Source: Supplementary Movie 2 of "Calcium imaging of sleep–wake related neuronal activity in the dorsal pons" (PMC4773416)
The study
The authors image calcium in genetically defined neurons in and near the laterodorsal tegmental nucleus of freely moving mice during natural sleep and waking, to learn how each cell type's activity relates to brain state and how it is arranged in space.

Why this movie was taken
It is the example session for glutamatergic neurons. A VGLUT2-IRES-Cre mouse received a Cre-dependent virus, so glutamatergic neurons express the calcium indicator GCaMP6s (brighter when calcium rises). Left: greyscale single-photon fluorescence through an implanted GRIN lens and head-mounted miniature microscope; arrowheads 1 and 2 mark the example regions of interest (neuronal somas); the word below gives the brain state (NREM or REM). Right, drawn as time passes: EEG power spectrogram (1–20 Hz), EMG (muscle activity) and ΔF/F of ROI1 and ROI2; turquoise shading marks REM sleep. Scale bar 50 µm; trace bars 20 s, 20% ΔF/F and 1 mV. Playback 5x; acquisition 10–15 frames per second; no clock is printed.

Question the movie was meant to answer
Does calcium activity in these glutamatergic neurons vary with brain state, and if so, how?

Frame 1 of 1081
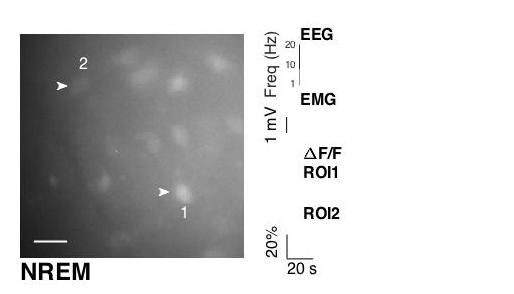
Glutamatergic neurons of the dorsal pons, in and around the laterodorsal tegmental nucleus, sit among cholinergic and GABAergic neighbours in a brainstem region long implicated in arousal and REM sleep. When one of these neurons fires, calcium enters its soma through voltage-gated channels and binds GCaMP6s, which brightens. Because this indicator decays over roughly a second or more, it reports bouts of firing rather than single spikes. In other work, many pontine neurons fall quiet in NREM and fire in REM, when the cortical EEG becomes fast and theta-rich and muscle tone collapses. The experiment asks whether these VGLUT2 cells follow that pattern, and whether they do so uniformly.

The mouse is scored as being in NREM sleep, though no EEG or EMG has been drawn yet to show it. About a dozen somas stand out from a diffuse glow that probably comes from out-of-focus cells and neuropil. Neuron 1 is already clearly visible, while neuron 2 barely rises above its surroundings. That difference need not mean different firing, since resting brightness also depends on indicator expression, depth and uneven illumination. Neuron 2 may simply be near its calcium baseline; only each cell's change over time can show its activity.

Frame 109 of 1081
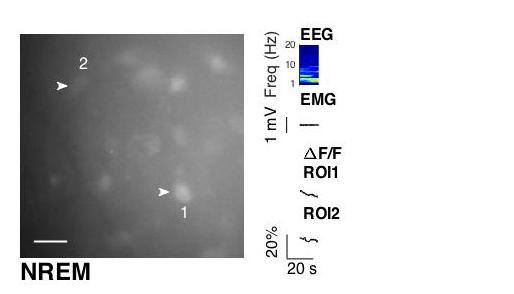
The mouse stays in NREM sleep, and the recordings now support that score. EEG power over roughly the first 14 seconds is concentrated below about 5 Hz, strengthening in the lowest band toward the end, as expected when cortical and thalamic neurons alternate together between firing and silence. The EMG is flat, so the muscles are quiet, but only the EEG argues against REM here, because tone is low in both states.

Under these conditions the glutamatergic neurons show little activity. Neuron 1 drifts down by about 4-5% ΔF/F and then levels off, while neuron 2 wavers by a few percent with no clear transient. The whole field dims by about 4% over the same time, so most of neuron 1's drift is shared with the tissue around it and cannot be credited to that cell alone. Calcium may be clearing from many out-of-focus cells and processes after earlier firing, although slight bleaching would look similar. This stretch gives a low NREM baseline for judging later changes.

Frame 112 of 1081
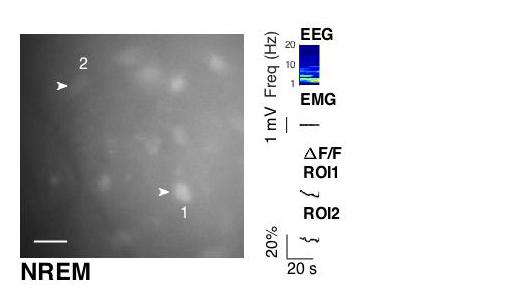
Light rises abruptly across the whole field, by 7-8% within about 0.3 s, while the mouse stays in NREM with a flat EMG. Neuron 1's soma brightens by about 5%, less than the tissue around it, and no soma stands out more, so diffuse light has been added without any resolved cell firing. A brighter lamp would raise somas and surroundings by the same fraction, and the somas have not moved sideways, so neither explains it well.

A brief volley in many out-of-focus glutamatergic cells and their processes would produce such a step, because GCaMP6s brightens faster than it dims. Single-photon microendoscopes are known to carry large background changes of this kind, from out-of-focus cells and neuropil but also from blood flow and focal drift (PMC5871355), so this remains a guess. The drawn traces trail the image by about a second, so neuron 1's small upturn is only the start of the same event. A decay over seconds would favour calcium.

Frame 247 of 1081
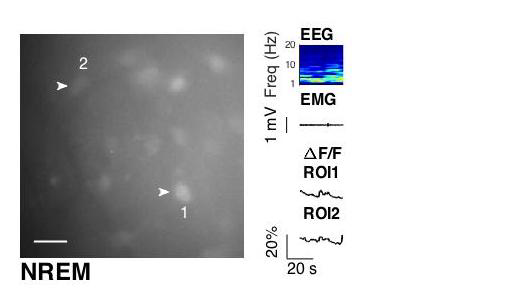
Neuron 2 fires on its own within NREM, the first event that belongs to a single resolved cell. After drifting slightly down, its trace climbs abruptly by about 7% in the last second or two, and its soma gains about half again in contrast while the tissue around it and the other somas stay level. A short burst of spikes is the likely cause.

Neuron 1's earlier upturn grew to roughly 5% ΔF/F and then fell in steps back to its low level over about 10 s, but the surrounding glow rose and fell with it and its soma gained no contrast. That slow decay favours calcium in many out-of-focus cells and processes over a firing bout in neuron 1. One unmarked soma well to the left of neuron 1 slowly dims.

EEG power has meanwhile spread into roughly 5-10 Hz while remaining strong at low frequencies, and the mouse is still scored NREM. One small EMG deflection, perhaps a twitch, came about 6 s after the shared rise and about 10 s before neuron 2's burst, so movement is an unlikely cause of either.

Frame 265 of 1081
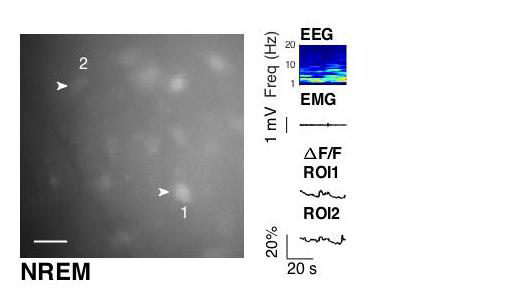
Neuron 2's activity was brief and was not the start of sustained firing. Over about 2.6 s its trace falls from the peak, losing roughly half of the 7% rise and returning close to its usual NREM level, while its soma again becomes barely distinguishable from the surrounding glow. The likeliest cause is a short burst of spikes that stopped, after which pumps and buffers cleared the calcium. The change stays confined to this soma, so tissue movement or background light would not explain it.

Neuron 1 stays near its low level and ends with an upturn of only about 2%, shared with the tissue around it. The unmarked somas do not gain contrast, so the population has not been recruited. EEG power remains strongest at low frequencies with some at 5-10 Hz, and the EMG is flat. The mouse is still in NREM, and neuron 2's isolated event did not mark a change of state.

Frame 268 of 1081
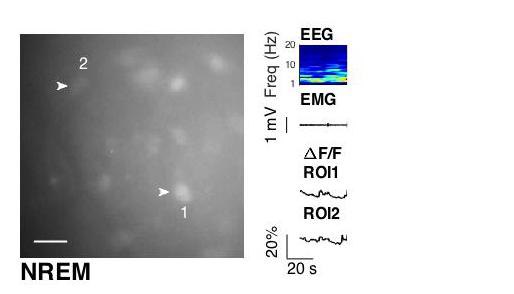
Both marked neurons' signals rise together over about 0.4 s, because the whole field brightens by about 8%. Neuron 1's small upturn steepens to roughly 4-5% ΔF/F, and neuron 2 turns sharply upward by a similar few percent after its recent fall. Neuron 1's soma gains slightly less than its surroundings, and the faint unmarked somas, if anything, lose contrast, so the added light is diffuse and neither marked cell can be said to have fired.

A shared input reaching many out-of-focus glutamatergic cells and their processes could raise calcium this way, as may have happened about 20 s earlier, when a similar step came without a twitch. The somas do not shift sideways, which argues against tissue sliding under the lens, although a small change in focus remains possible. The EMG may show a tiny deflection at its newest edge, which would fit a small twitch.

EEG power stays strongest at low frequencies and the mouse is still scored NREM, so this is not yet evidence of a state-linked response. A decay over a second or more would favour calcium.

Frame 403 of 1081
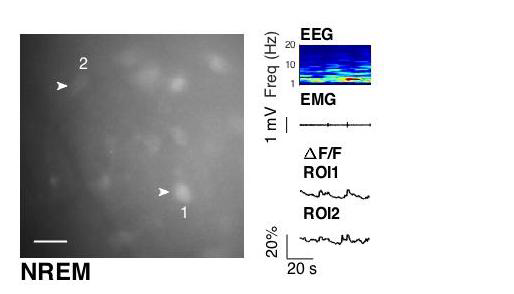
The shared rise decays and NREM sleep deepens. Over roughly 18 s, neuron 1's trace tops out near 7% ΔF/F, loses about half within a couple of seconds, then declines in small steps to its earlier low; neuron 2 drops back faster and wavers by a few percent, with a slight upturn in both at the end. The tissue around neuron 1 follows the same course, so its slow tail fits calcium clearing from many cells and processes and does not show firing of neuron 1.

An unmarked soma well to the left of neuron 1 has its own event: its contrast rises by about half over roughly 7 s after the shared step, then fades by the end. It is the clearest cell-specific activity here.

A sharp, brief EMG deflection now confirms a twitch at the time of the joint rise. A brief arousal-related input could drive both, while movement alone would not leave a tail of seconds.

EEG power surges near 3 Hz for about 10 s after the twitch, then eases. That strong delta activity argues against my earlier suggestion that low activity gives way to shared firing only as delta weakens: the shared rise came as delta grew.

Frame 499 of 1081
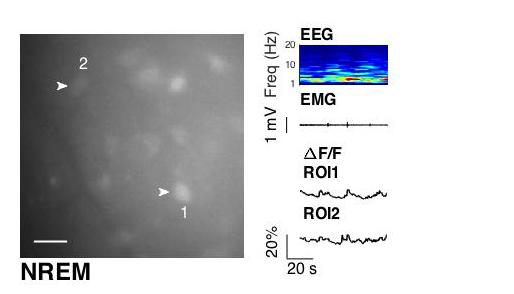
Diffuse activity around neuron 1 builds modestly while the mouse stays in NREM. Over about 13 s neuron 1's trace climbs gradually from its low by roughly 6% ΔF/F, slips back by about half, then turns up again, but the field brightens and dims with it and the soma gains no contrast of its own. Scattered spikes in many out-of-focus cells and processes, summed by slow GCaMP6s, could produce so gradual a ramp, though drifting background light from another source could contribute. A tiny EMG deflection falls just before its start, but the climb continues for seconds after, so a brief tissue movement cannot explain it.

Neuron 2 wavers within a few percent until a small rise in the last second, too recent to interpret. A bright unmarked soma in the upper field gains roughly a tenth in contrast from midway and keeps it, so at least one resolved cell becomes slightly more active.

Delta power near 2-3 Hz eases during most of the climb and surges again at the end, with calcium light still above its low. Within NREM the link between delta and calcium is therefore loose. The signals stay small, with no sign of REM.

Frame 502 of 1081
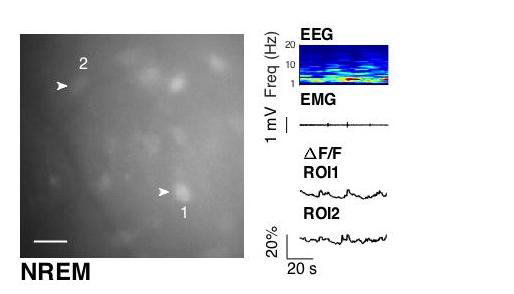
A third abrupt, field-wide rise begins, by about 6% within roughly 0.4 s, and the mouse remains in NREM sleep. Neuron 1's soma brightens by about 4%, slightly less than the tissue around it, so again diffuse light is added without clear firing in the marked cell. The drawn traces trail the image by about a second, so their still-small upturns do not contradict the rise.

A small unmarked spot below and to the left of neuron 1 becomes more distinct, as it did at both earlier steps. It may be a process or an out-of-focus cell that takes part in the same volley, which would favour calcium over a change in the lamp, though the signal is faint.

Low-frequency EEG power remains strong and the EMG is flat, so neither a state change nor a twitch accompanies it. Two of the three steps have now come without a detectable twitch, so movement is unlikely to be their general cause. A common synaptic input during strong delta is possible, but nothing here identifies it.

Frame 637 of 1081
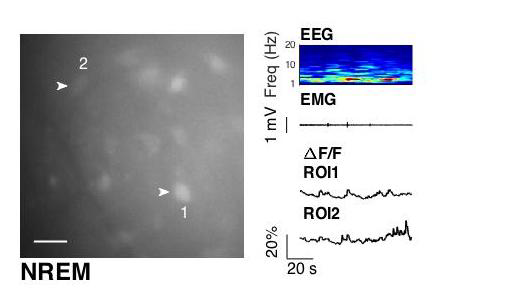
Neuron 2 now fires in a cluster of bouts, its strongest activity so far. Over about 18 s, its small upturn becomes a slow rise carrying several brief peaks, the largest about 15% ΔF/F above its earlier NREM level and roughly twice its previous events. Its soma's contrast doubles at that peak while the surrounding tissue hardly changes, so the bouts belong to the cell. The signal then returns almost to baseline within about 3-4 s, and the soma is again barely visible.

Neuron 1 peaks early, near 5%, with the fading field-wide rise, then stays at a low plateau. An unmarked soma, the second one above neuron 1, brightens for 2-3 s exactly with neuron 2's largest peak, although the two lie about 170 µm apart and the tissue between them does not brighten. Another, well to the left of neuron 1, regains contrast over about 10 s. A small subset may therefore share input while most cells stay quiet.

The EMG stays flat, so a twitch is unlikely to explain the bouts. Neuron 2's activity begins as the delta surge ends and grows as delta eases, with some power around 5-8 Hz at the end. That could herald a state change, but the mouse is still in NREM.

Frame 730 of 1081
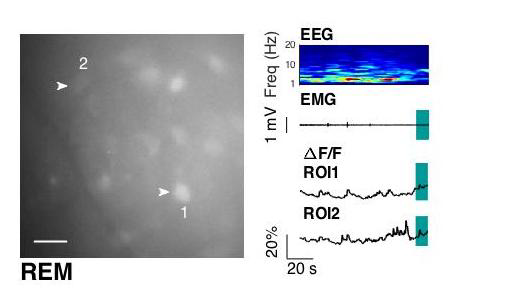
The mouse enters REM sleep, and a different set of glutamatergic cells becomes active with it. Low-frequency EEG power fades and a narrow theta band emerges near 8 Hz, while the EMG stays almost flat. The cortex and hippocampus have probably left slow synchronous activity, so the 5-8 Hz power noted last time was plausibly an early sign of this transition.

Two unmarked somas switch on about 1-2 s after REM is scored and stay bright for about 6 s: one roughly 27 µm from neuron 2, the other to the upper right of neuron 1. Each rises well above its own surroundings, so local firing is likely; both are fading at the end.

Neuron 1's trace starts climbing about 2-3 s before REM is scored, then holds roughly 8% ΔF/F above its late-NREM level. The whole field brightens by 10% or more alongside it, and the soma gains little contrast, so this mainly reports diffuse light, probably from many out-of-focus cells and processes. Neuron 2's own soma does not gain contrast; its 5-7% rise probably comes from the field and its bright neighbour. The early lead suggests recruitment during the transition; it does not show that these cells trigger REM.

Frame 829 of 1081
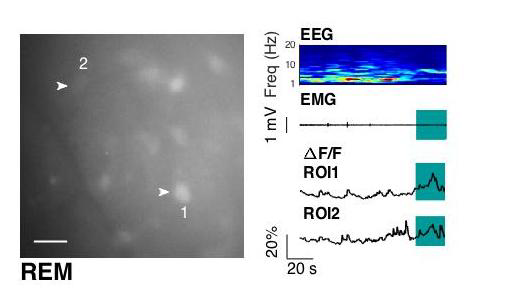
Early REM brings a large shared rise followed by a separate bout in neuron 2. Over about 13 s, neuron 1's trace steepens to a peak roughly 18% ΔF/F above its late-NREM level, then loses most of that gain within about 5-6 s, and neuron 2's trace climbs in parallel to about 13%. The whole field brightens and dims with them, to about 25% above late NREM, while neither marked soma gains contrast. The joint peak is therefore diffuse light, probably summed from many out-of-focus cells and processes, and does not show that both neurons fired.

Neuron 2's second jump is different: its soma more than doubles in contrast within about a second and decays over several seconds while the surrounding glow and neuron 1 are low. This is cell-specific firing, and it does not exceed the pre-REM bursts. The second soma above neuron 1 brightens slightly with it, as it did during neuron 2's pre-REM peak. The two somas that lit at REM onset return to baseline.

The narrow theta band persists near 7 Hz and muscle tone stays low. REM continues while calcium light rises and falls, so steady strong firing in these cells is not needed to maintain it.

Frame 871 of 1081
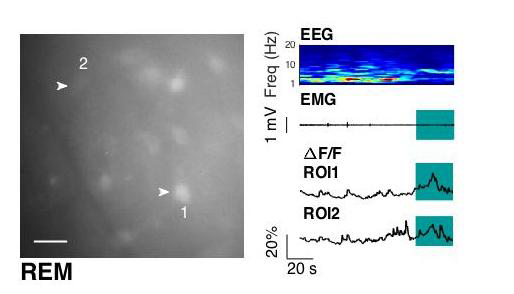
Glutamatergic activity enters a lull within REM sleep, so in this state it comes in episodes. Over roughly 6 s, neuron 1's trace wavers by a few percent and settles close to its late-NREM level as the field around it dims, while neuron 2 completes the fall from its second REM peak, shows only a small bump that the field shares, and also ends near baseline. Firing has probably become sparse, leaving pumps and buffers to clear the calcium that remained. No unmarked soma brightens strongly, so activity has not visibly shifted to other cells in the field.

The theta band near 7 Hz persists and muscle tone stays low, so the lull does not mark an exit from REM. Very faint EMG deflections appear, too small to be sure they are twitches, and they come without a strong calcium response. Input to these cells may be phasic: in other work brainstem neurons fire synchronously at pontine waves in both REM and NREM (PMC6996931), but no such waves or eye movements are recorded here.

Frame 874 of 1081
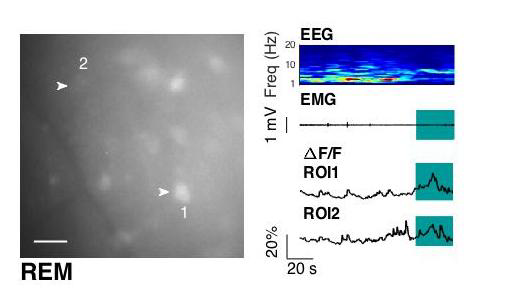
The lull ends here: the whole field brightens by more than a tenth within about 0.4 s and is still climbing, faster than at any earlier step. Neuron 1's soma brightens with it, but not more than the tissue around it, and neuron 2 does not stand out, so the first sign of renewed activity is diffuse and cannot be assigned to either marked cell. The drawn traces trail the image by about a second and still lie near their late-NREM levels.

A synchronous volley in many out-of-focus glutamatergic cells and their processes would fit so fast a rise, since GCaMP6s brightens quickly. A lamp change would scale the somas as much as the glow, and neuron 1's excess over its surroundings does not grow, which argues against that; a small focus change is harder to exclude.

The theta band persists, so REM continues. The EMG carries only very faint deflections in the seconds before the rise, which leave a twitch-related input possible but not shown.

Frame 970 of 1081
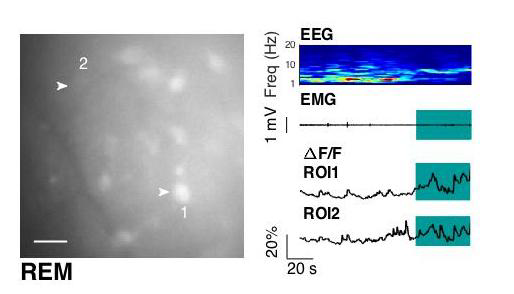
REM now recruits several glutamatergic cells in turn on top of the diffuse rise. The rise that ended the lull reaches the drawn traces, with neuron 1 up roughly 15% ΔF/F and neuron 2 about 12%; the field then dims, brightens again, and in the last second or so climbs by another 18%. Neuron 1 stays high for about 10 s and its soma looks brighter, but it gains under a tenth over its surroundings. Neuron 2's soma is almost lost in the glow, so its trace here is mostly background.

A small unmarked soma just above neuron 1 switches on about 4 s into the interval, stays bright, and jumps again near the end, each time with little change in its surroundings. The soma well to the left of neuron 1 brightens for about 8 s and fades, and others at the upper and lower edges of the field emerge and remain distinct. A bright soma in the upper field dims meanwhile. These opposite and staggered changes point to local firing, although slow focus drift may contribute to the lasting ones.

The joint onset suggests common excitatory input. Faint EMG deflections before the first rise and near the last one leave a twitch-related contribution possible. Theta continues and muscle tone stays low.

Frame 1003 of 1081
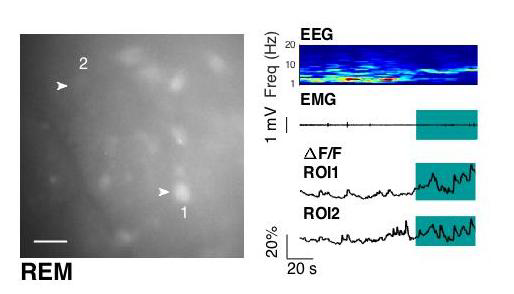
The strongest shared rise fades while activity passes between neighbouring cells. Over about 4-5 s neuron 1's trace, trailing the image slightly, draws a jump of roughly another 8% ΔF/F to about 25% above its late-NREM level and then a partial fall. Neuron 2's trace rises at the same time to slightly above its pre-REM burst. The field itself dims by about 16% over this interval, and neither marked soma gains much contrast, so this record peak mainly reports diffuse light.

The unmarked cells above neuron 1 take turns. The nearest one dims but stays above its own baseline, while from about 1.5 s in the next one higher brightens sharply and stays bright as the surrounding glow falls, so added common light cannot explain it. Local firing is likely; a focus shift would not readily give so abrupt an onset in one cell.

Faint EMG deflections fall close to the shared rise and again about when the second cell brightens, and could mark REM twitches, leaving twitch-related input possible. Theta near 8 Hz persists and muscle tone stays low, so the mouse remains in REM.

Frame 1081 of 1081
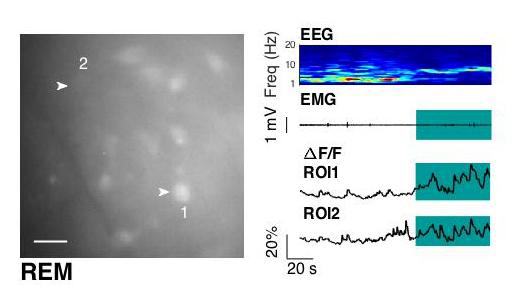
REM activity wanes and surges again, so it remains phasic to the end of the recording. Over about 4-5 s neuron 1's trace falls to roughly 6% ΔF/F above its late-NREM level, then rebounds over about 3.5 s to slightly over 20%; neuron 2 falls nearly to baseline and rises at the same time by about 10%. The field falls and brightens in parallel with little gain in either soma's contrast, so the rebound is again mainly diffuse, probably from many out-of-focus cells and processes. The soma just above neuron 1 fires once more early on and decays, and the next one higher dims and then partly recovers.

Theta persists near 8-9 Hz, and the EMG is flat during this last rise, so a surge needs no detectable twitch.

In this session glutamatergic calcium light does vary with state: the field is on average about 17% brighter in REM than in NREM, with more frequent abrupt rises, and several unmarked somas light up only in REM. Neuron 1's rise is not clearly its own, and neuron 2's clearest bouts fall mostly before REM. With one REM episode and no waking shown, the movie cannot establish cause or separate REM-selective from wake/REM-active cells.

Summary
Glutamatergic neurons of the dorsal pons admit calcium when they spike, so GCaMP6s brightens during bouts of firing and dims over seconds as calcium is cleared. Times are estimated from the trace scale bar (about 143 s in total). During NREM (0 to about 88 s), delta dominates the EEG. Three abrupt field-wide rises of 6-8% (about 14, 35 and 66 s; one with an EMG twitch) lift both traces, while neuron 2 fires alone at about 32 s and in a cluster of bouts at 70-82 s, reaching 15% ΔF/F.

As theta replaces delta, the field brightens 2-3 s before REM is scored, and two unmarked somas light up for about 6 s just after it. Shared surges peak near 100, 129 and 141 s, with a lull at about 110-115 s. Neuron 2 has one bout of its own at about 105 s. From about 116 s other unmarked somas, including two above neuron 1, brighten in turn.

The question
Partly answered. Calcium light varies with state: it averages about 17% higher in REM than in NREM, and abrupt field-wide rises come more often (about 10 in 56 s against 4 in 88 s). Neuron 1's trace reaches 18-25% above late NREM in REM (frames 829, 970, 1003, 1081), but it follows the light around the soma almost exactly, and the soma's own excess grows by only about a tenth, back to its level at the start of NREM. Its REM preference is therefore mostly diffuse signal, probably from out-of-focus cells and neuropil, though focus and blood flow can also change such background (PMC5871355). Neuron 2's own events fall at 32 s, 70-82 s and 105 s, so they do not favour REM. Better evidence for REM recruitment comes from unmarked somas that brighten only then (730, 970, 1003). One REM episode and no waking cannot show whether such cells are REM-selective or also wake-active.

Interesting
Neuron 2 bursts about 18 to 6 s before REM, and a soma about 170 µm away brightens with its largest peak while the tissue between does not. A small subset may be engaged by the approach to REM. Low confidence, from one transition; align many transitions, including failed ones, and then silence such cells just before REM.

The field-wide rises start within about a second, decay over seconds, and add diffuse light without scaling the somas. They could be synchronous volleys: in other work brainstem neurons fire together at pontine waves in REM and NREM (PMC6996931). Moderate confidence that they are not lamp changes or sideways movement, low in the cause; record pontine waves with two-photon imaging or a calcium-independent reference wavelength.

Different somas light up at REM onset and late in REM, hardly overlapping. REM may recruit cells in sequence. Low confidence, since slow focus drift may expose some; test whether the order repeats across REM episodes after subtracting the background.

